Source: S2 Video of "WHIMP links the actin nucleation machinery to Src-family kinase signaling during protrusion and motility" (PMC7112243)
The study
The authors study WHIMP (Gm732), a mouse protein with a WCA domain, the kind of domain that WASP-family proteins use to act on the Arp2/3 complex and actin. They change its level in cultured mouse cells and examine actin, membrane protrusions and cell migration.

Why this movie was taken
It is one of a set of competition-type wound assays in which control cells and cells depleted of one factor face the same gap. The cells are B16-F1 mouse melanoma cells, grown in two reservoirs separated by a 0.5 mm silicone barrier that was then removed. Cells at the top received a control siRNA; cells at the bottom received siWHIMP-b, one of the independent siRNAs against WHIMP. Imaging is phase contrast with a 10x objective, with no fluorescent marker. The paper states one image every 5 min for 12 h after barrier removal; the file has 157 frames, slightly more than this predicts. No clock or scale bar is visible in the frames supplied.

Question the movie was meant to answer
How do the cells on each side of the gap behave over time, and do the two sides differ?

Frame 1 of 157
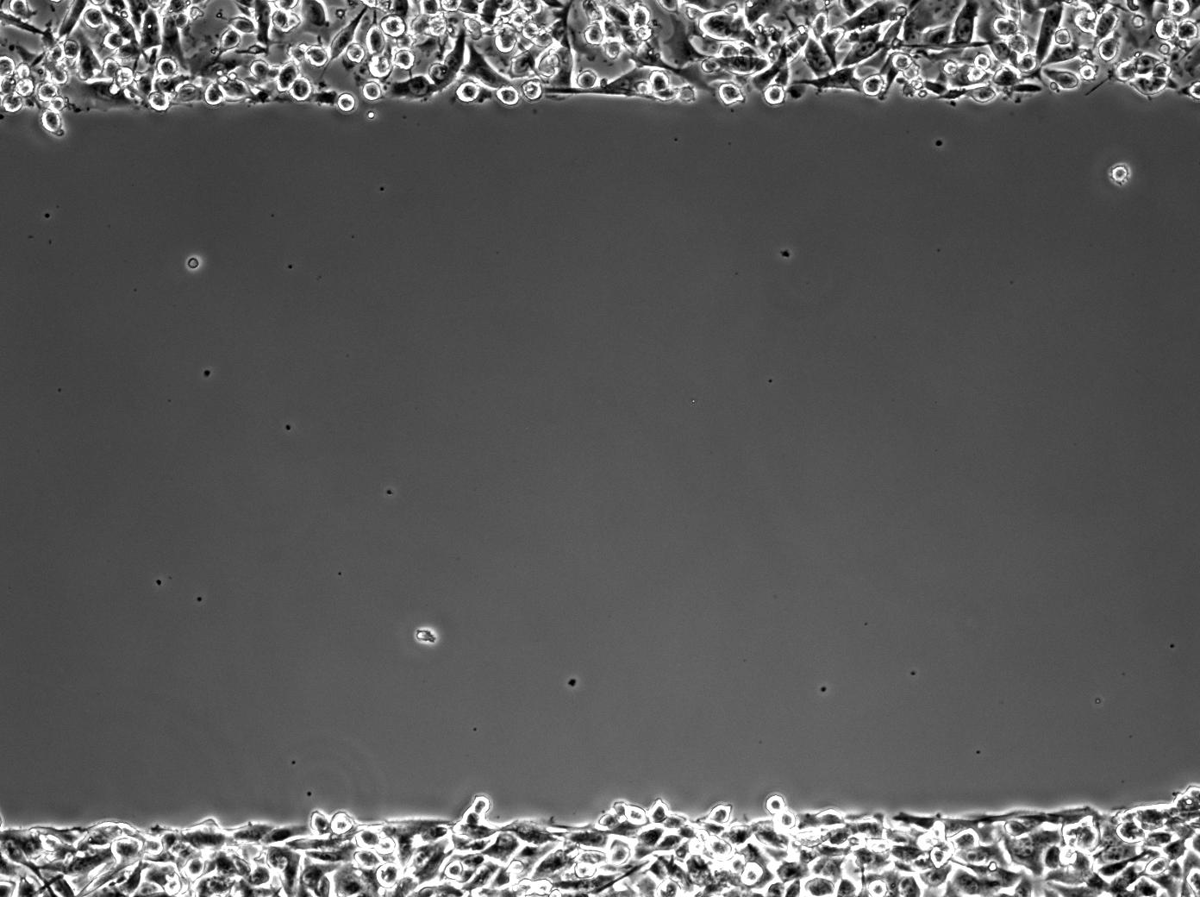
Two populations of B16-F1 melanoma cells face each other across bare substrate and have not yet begun to invade it: both margins are still straight along the line of the removed barrier, with no broad lamellipodia visible beyond them. The gap holds only a few isolated round bodies, probably loose cells or debris, so any later occupation should come from the two fronts.

B16-F1 cells are known for fast, broad lamellipodia, in which Arp2/3 complex nucleates branched actin that pushes the membrane forward, while adhesions grip the substrate and myosin helps pull up the rear. Cells at a free edge lose contact with neighbours on one side, which normally biases protrusion outward. WASP-family proteins switch on Arp2/3 through WCA domains; WHIMP carries one, so the assay asks whether depleting it changes how cells advance compared with control cells in the same dish.

The sides do not start identically. The control population includes many rounded, phase-bright cells, weakly attached, dividing or dying, among spread and spindle-shaped ones, with some open substrate between them. The siWHIMP-b cells look more tightly packed, with a few rounded cells perched on their edge. Crowding can itself push cells outward, so density could confound any later difference in advance.

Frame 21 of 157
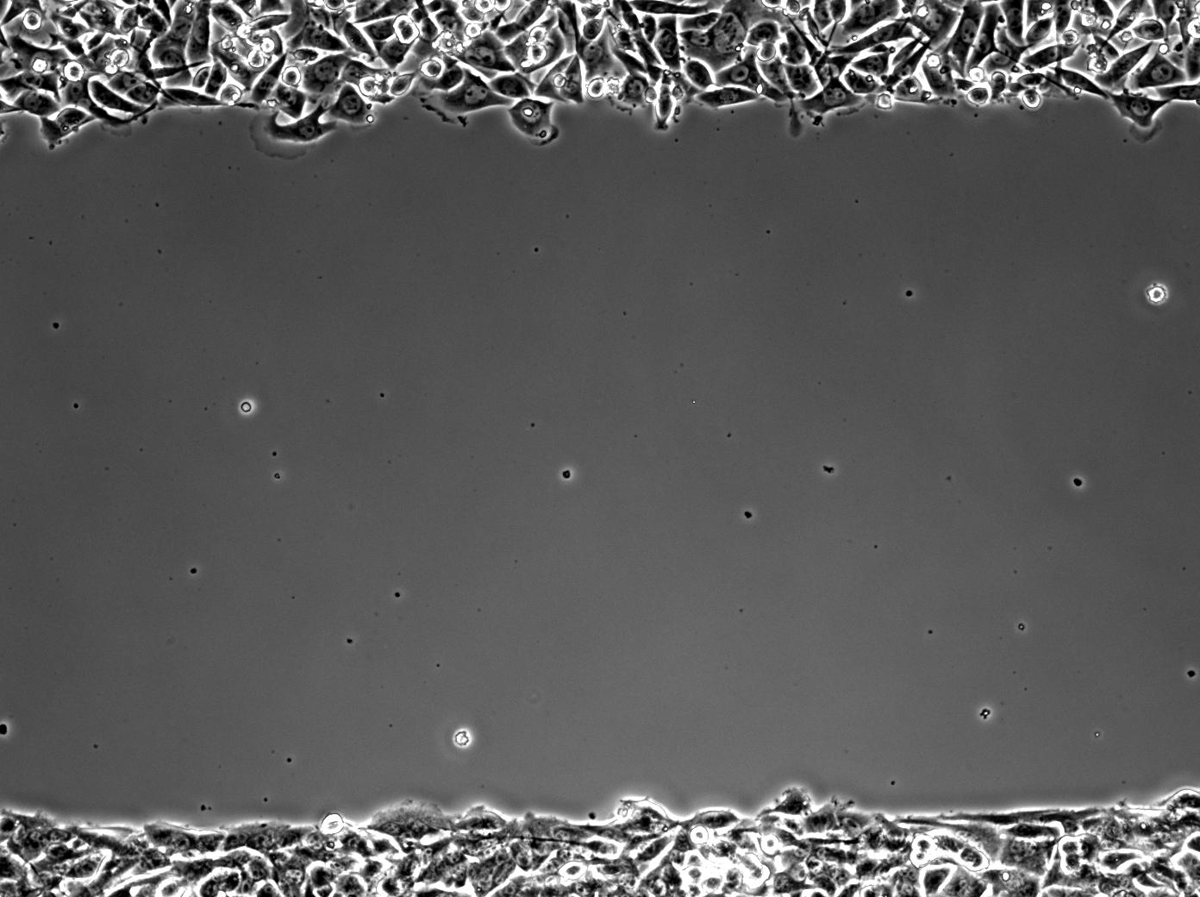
Over roughly 100 minutes the control cells start moving into the gap, while the siWHIMP-b front mostly holds its line. Control margin cells flatten, and from about halfway through the interval several extend thin, broad lamellipodia. The clearest is a wide crescent spreading ahead of a cell body, which is what Arp2/3-branched actin pushing against the membrane would be expected to produce. Their edge has turned from straight to scalloped, so individual cells are leading rather than a uniform sheet.

Many rounded cells, especially on the control side, have spread and now fill spaces between neighbours, probably re-adhering after handling. On the depleted side, several edge cells lie parallel to the margin, and only a few low, ruffled bulges project, so protrusion is weaker but not absent. Tighter packing and edge alignment could also delay this front, so the lag cannot yet be assigned to WHIMP loss.

The round bodies drift together across the gap without spreading, so they are loose and not migrating.

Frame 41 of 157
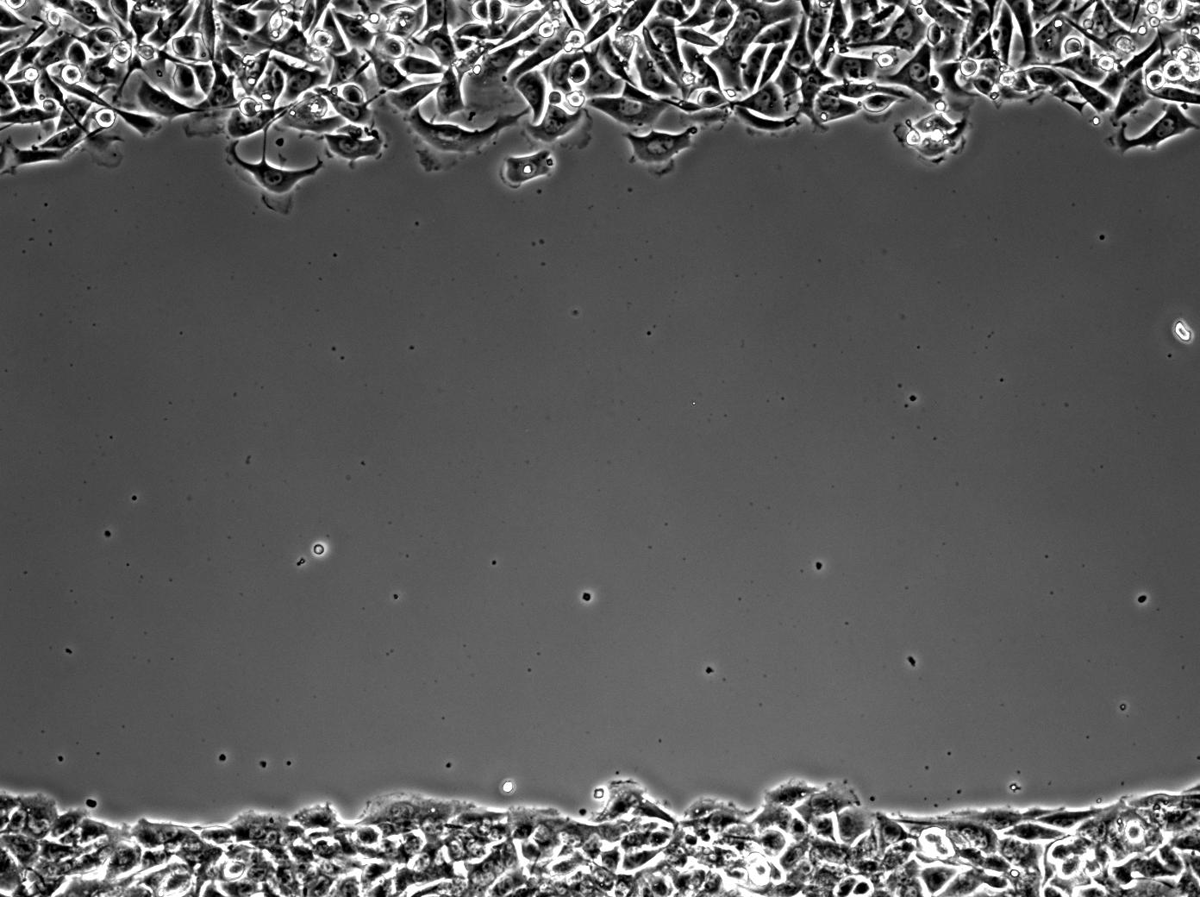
The control cells have turned protrusion into travel, leaving their margin largely as individuals, while the siWHIMP-b cells creep forward as a compact sheet. The crescent-shaped control leader keeps renewing its lamellipodium and carries its body and nucleus forward. Taking the starting gap as 0.5 mm, it covers roughly 35–40 µm in 100 minutes. Its rear stays tied to the cells behind by a thin, stretched strand, so the front is outpacing release of the tail, probably held by lingering adhesions. Nearby, another cell pulls free of the margin, contracts to a compact, phase-bright form, then flattens again. Gaps open behind several leaders, suggesting weak cell–cell cohesion and traction from their own fronts rather than pushing from behind.

The depleted margin gains only a little, mostly where low, broad lamellae bulge outward; cells lying along the edge elsewhere barely advance. These cells can still protrude, but little of it becomes net displacement. Reduced Arp2/3 activation could explain this, though tight packing holding edge cells in place remains an alternative.

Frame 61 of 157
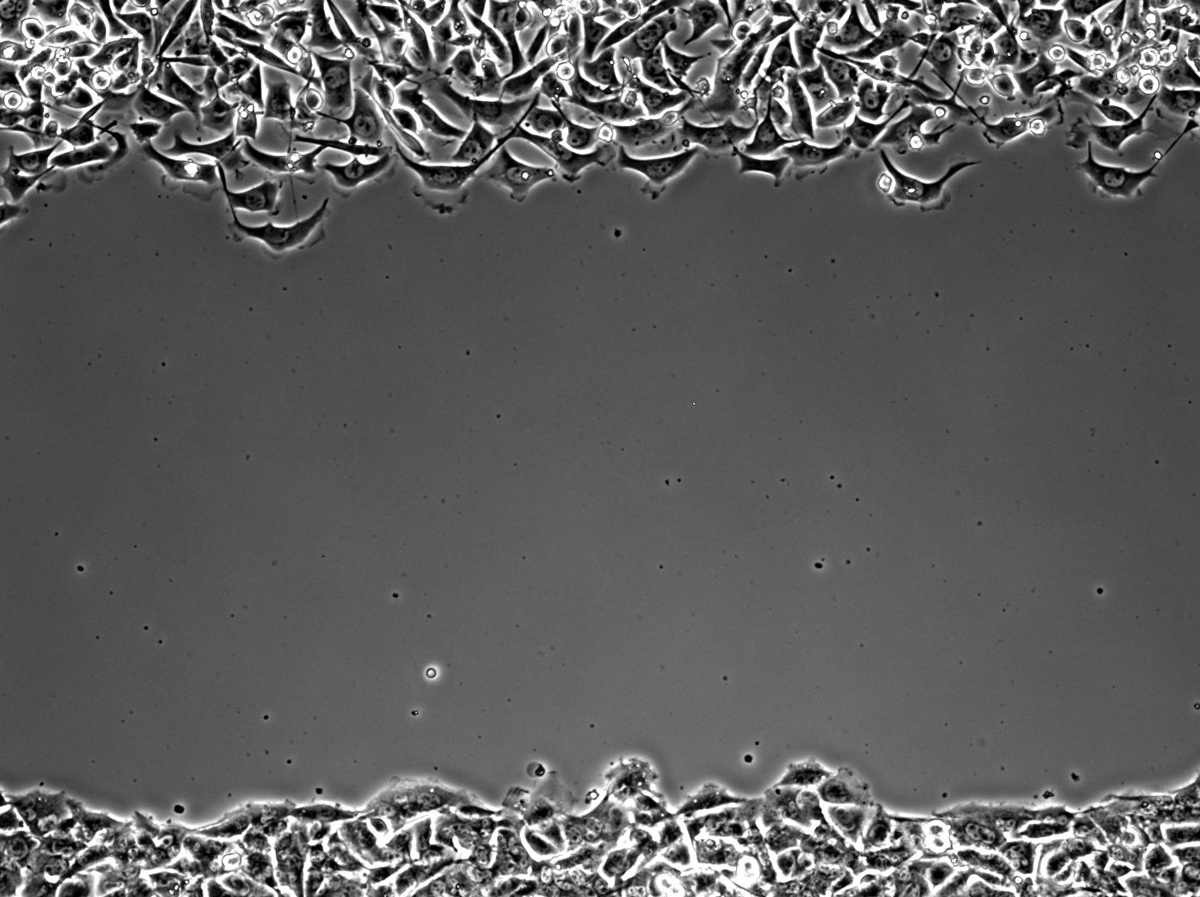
The control cells now advance as a whole front of separate migrants. Most edge cells move forward with crescent bodies and narrow, ragged lamellipodia, so the second rank has caught up with early leaders. The foremost cell covers another 30–40 µm, about its earlier pace, probably sustained by steady actin assembly and adhesion turnover. Its thin rear strands persist, consistent with slow tail release. A rounded, phase-bright cell appears behind it, flattens within about half an hour and follows. The compact cell that had pulled free spreads but hardly advances, and its neighbours draw level, so leadership is not fixed.

The siWHIMP-b sheet remains cohesive. Its existing bulges gain perhaps 15 µm, still edged by small ruffles, and most of the margin between them barely moves. One cell beside the central bulge is different: it spreads a pale, very thin triangular lamella about 20 µm into the gap within about 40 minutes and holds it for an hour, so a depleted cell can build a broad and lasting protrusion while its body lags. Control leaders also lie parallel to the edge yet travel broadside, so alignment alone, which I raised earlier, is a weaker explanation for the lag. Less frequent protrusion fits, but packing and cohesion remain confounders.

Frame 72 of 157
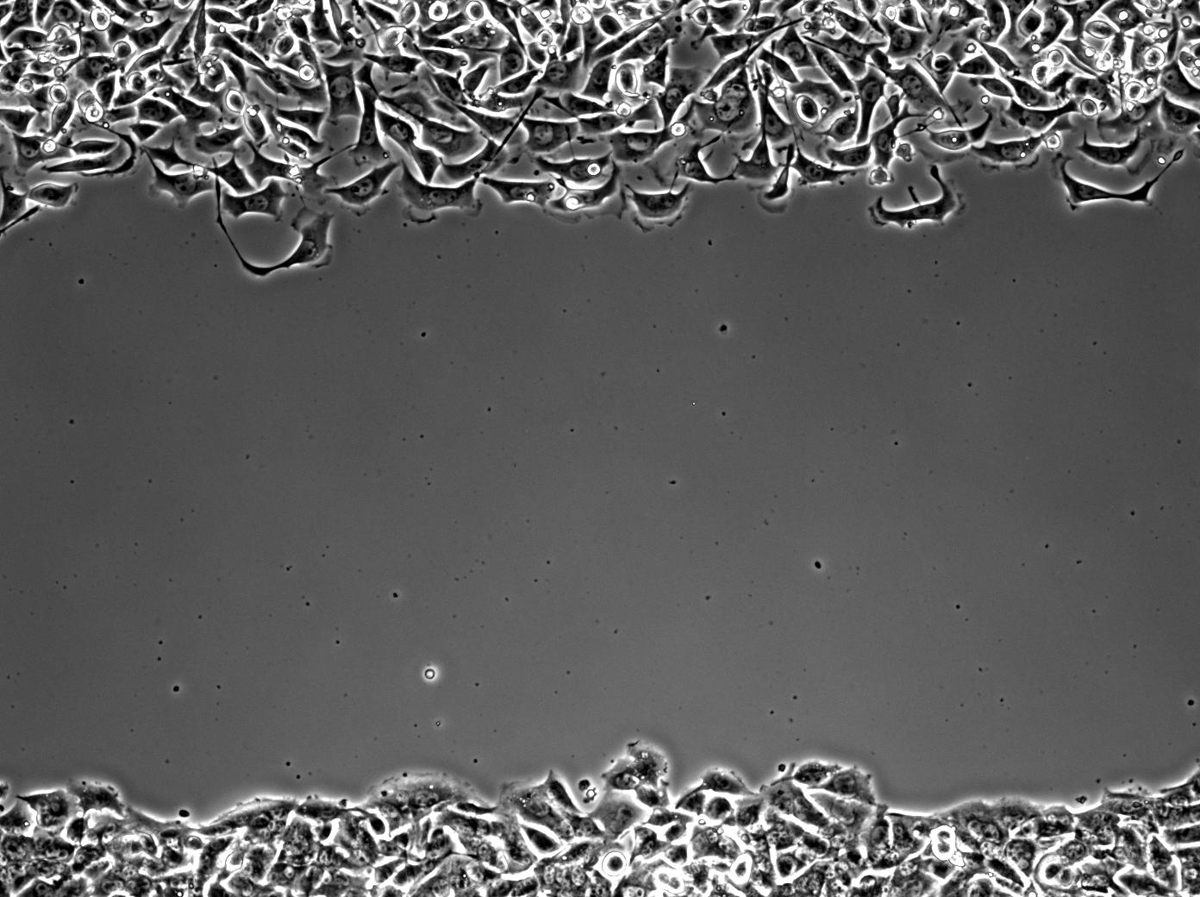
The foremost control cell turns rather than continuing straight ahead. Over these ~55 minutes its broad crescent first advances 10–15 µm, then its lamellipodium shrinks along the front and concentrates at one end. The nucleus follows sideways, drawing the opposite end into a thin, curved strand, until the new front points along and partly back toward the margin. Branched-actin assembly has probably shifted to that end while the strand stays anchored behind; tail tension may help swing the cell round. Protrusion therefore remains active while forward progress slows. Other control leaders keep advancing broadside, and a phase-bright cell appears at the margin, with a fresh lamella spreading there soon afterward, so the front does not depend on one cell.

The siWHIMP-b margin stays nearly in place overall, gaining about 5 µm against about 15 µm for the control front, but its central bulge lifts outward by roughly 10 µm. Beside it, the pale lamella that had stood empty fills as a dense, nucleated body moves up into it and neighbouring cells become more distinct. These cells can therefore follow a protrusion with their bodies, only slowly and locally; packing remains a confounder.

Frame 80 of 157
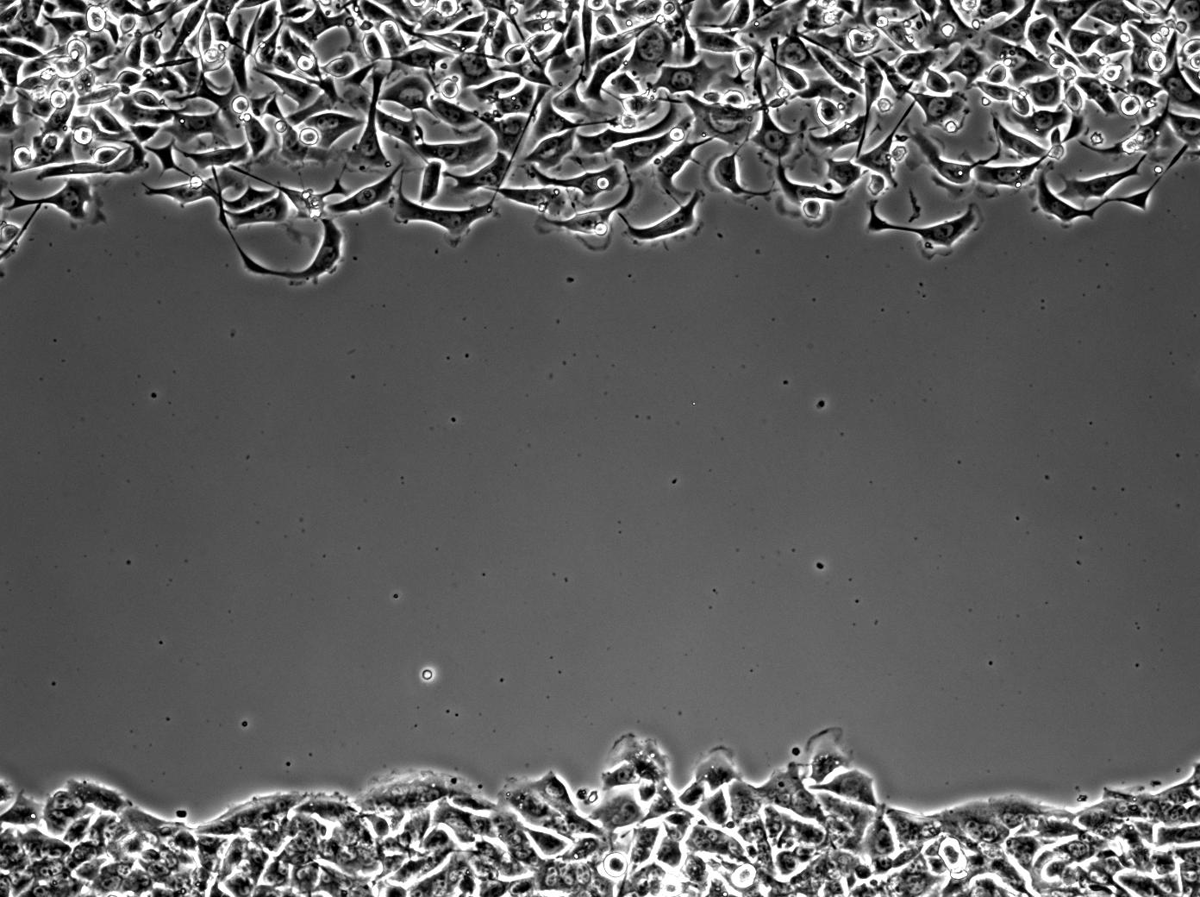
The foremost control cell abandons its turn toward the margin without regaining real forward travel. Over about 40 minutes its margin-facing lamellipodium shrinks while a thin, ruffled one reopens along the gap-facing curve, yet that edge gains only about 5 µm. Its tail strand remains attached, so branched actin has probably rebuilt on the outer side while the anchored rear limits displacement; this turn was a change of protrusion site rather than a lasting reversal. Other control crescents continue broadside, one moving its front outward by 20–25 µm, so the control front still advances on many independent cells.

The siWHIMP-b margin loosens further in its central stretch. Two cells beside the older bulge push out roughly 15 and 25 µm, the farther one late in the interval with a thin, fan-shaped lamella, while the flanking sheet barely moves. These cells can therefore still assemble broad protrusions, probably through remaining WHIMP or other Arp2/3 activators such as the WAVE complex; B16-F1 cells can form lamellipodia-like sheets even without that complex (PMC9511706). That weakens a simple failure-to-protrude reading and points toward how often protrusion starts, how long it lasts, or whether neighbours hold it back.

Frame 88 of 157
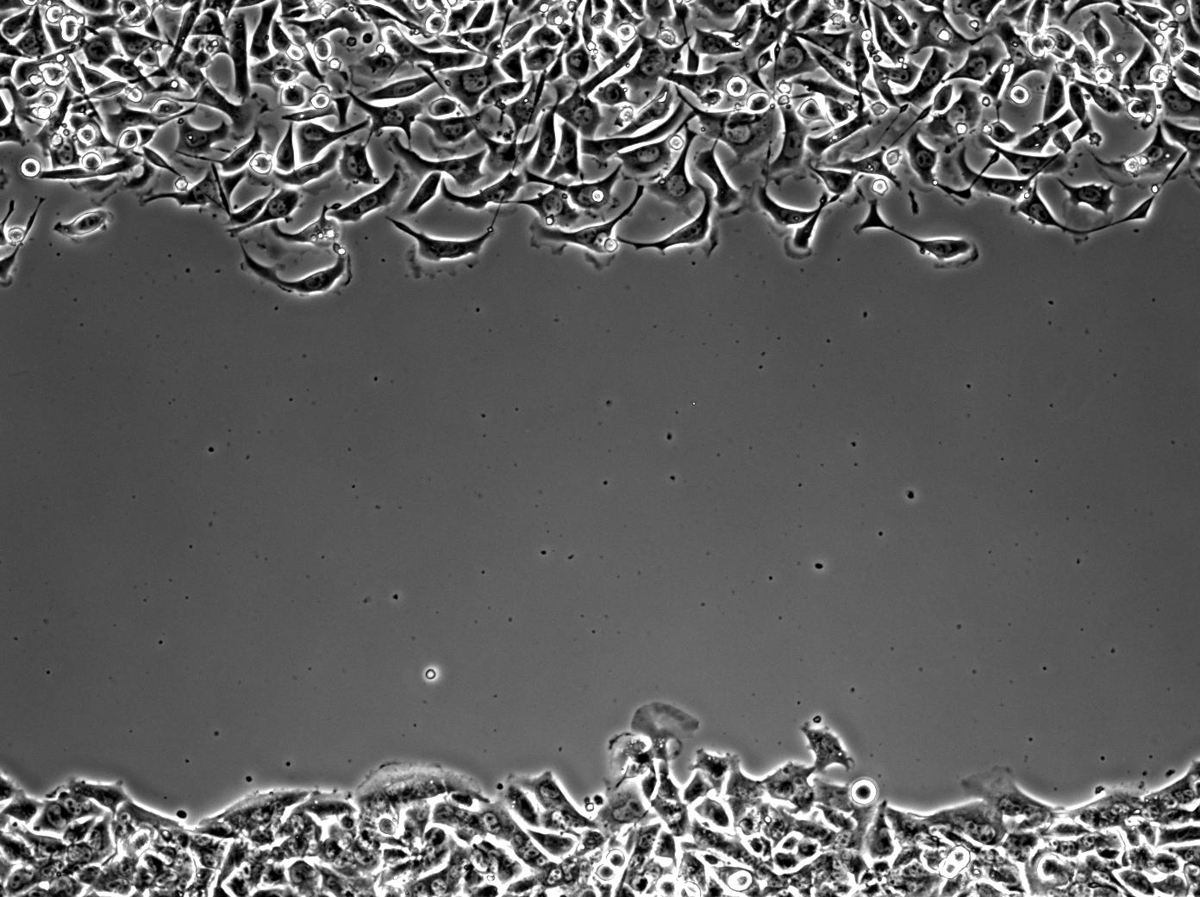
The foremost control cell partly re-centres itself as its long tail strand shortens, probably because rear adhesions are giving way. A pale, ruffled lamellipodium rebuilds along its gap-facing curve, and the nucleus slides down from the margin-facing arm into the crescent, though it still sits nearer that end. The leading edge gains only about 10 µm, so these 40 minutes go mostly into restoring polarity. A neighbouring margin cell contracts abruptly into a compact, phase-bright form and breaks away, another sign of strong contractility and weak cohesion. Other crescents still advance broadside, one by about 20 µm.

The siWHIMP-b cells now make conspicuous but unstable protrusions. One fan-shaped lamella collapses, leaving its cell small, spiky and nearly pulled free, while the older bulge first recedes and then throws out a new broad fan. Another lamella opens on the previously quiet flank, and a rounded cell, possibly mitotic, appears behind the spiky one. This supports short-lived protrusion over complete failure to protrude, but local loosening also coincides with it, so cohesion is not excluded.

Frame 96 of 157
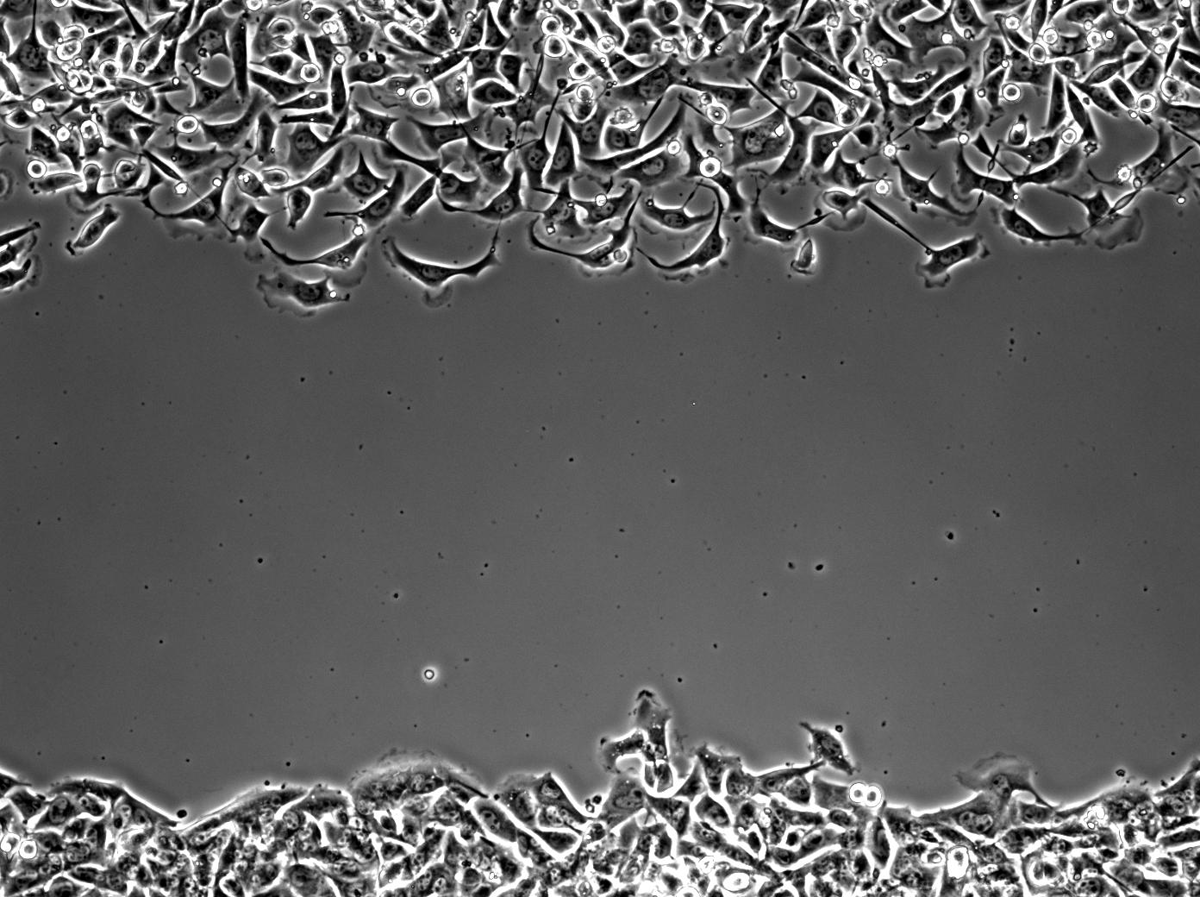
The foremost control cell completes its rear release and recovers forward travel. Its curved tail strand snaps straight within about 5 minutes and pulls in over the next 15, leaving a short, straight body; fresh lamella then spreads along both the gap-facing edge and the former tail end, carrying the front roughly 10–15 µm. Rear adhesions probably yielded to myosin tension, and the freed edge became available for branched-actin protrusion. The cell behind takes up the same crescent form as it follows, and a neighbouring crescent advances about 20 µm, so the control front keeps replenishing its leaders. In the last 5 minutes a slender control cell elsewhere breaks from its rear tether and shortens, another release by recoil.

The rounded siWHIMP-b cell is now clearly mitotic: it elongates, then separates into two round daughters, so the depleted cells remain able to divide. The broad fan on the older bulge narrows early and becomes a slender, irregular projection with little net gain, whereas the flank lamella widens. Short-lived protrusion thus recurs, consistent with poor persistence, although WHIMP's specific role cannot be separated from cohesion here.

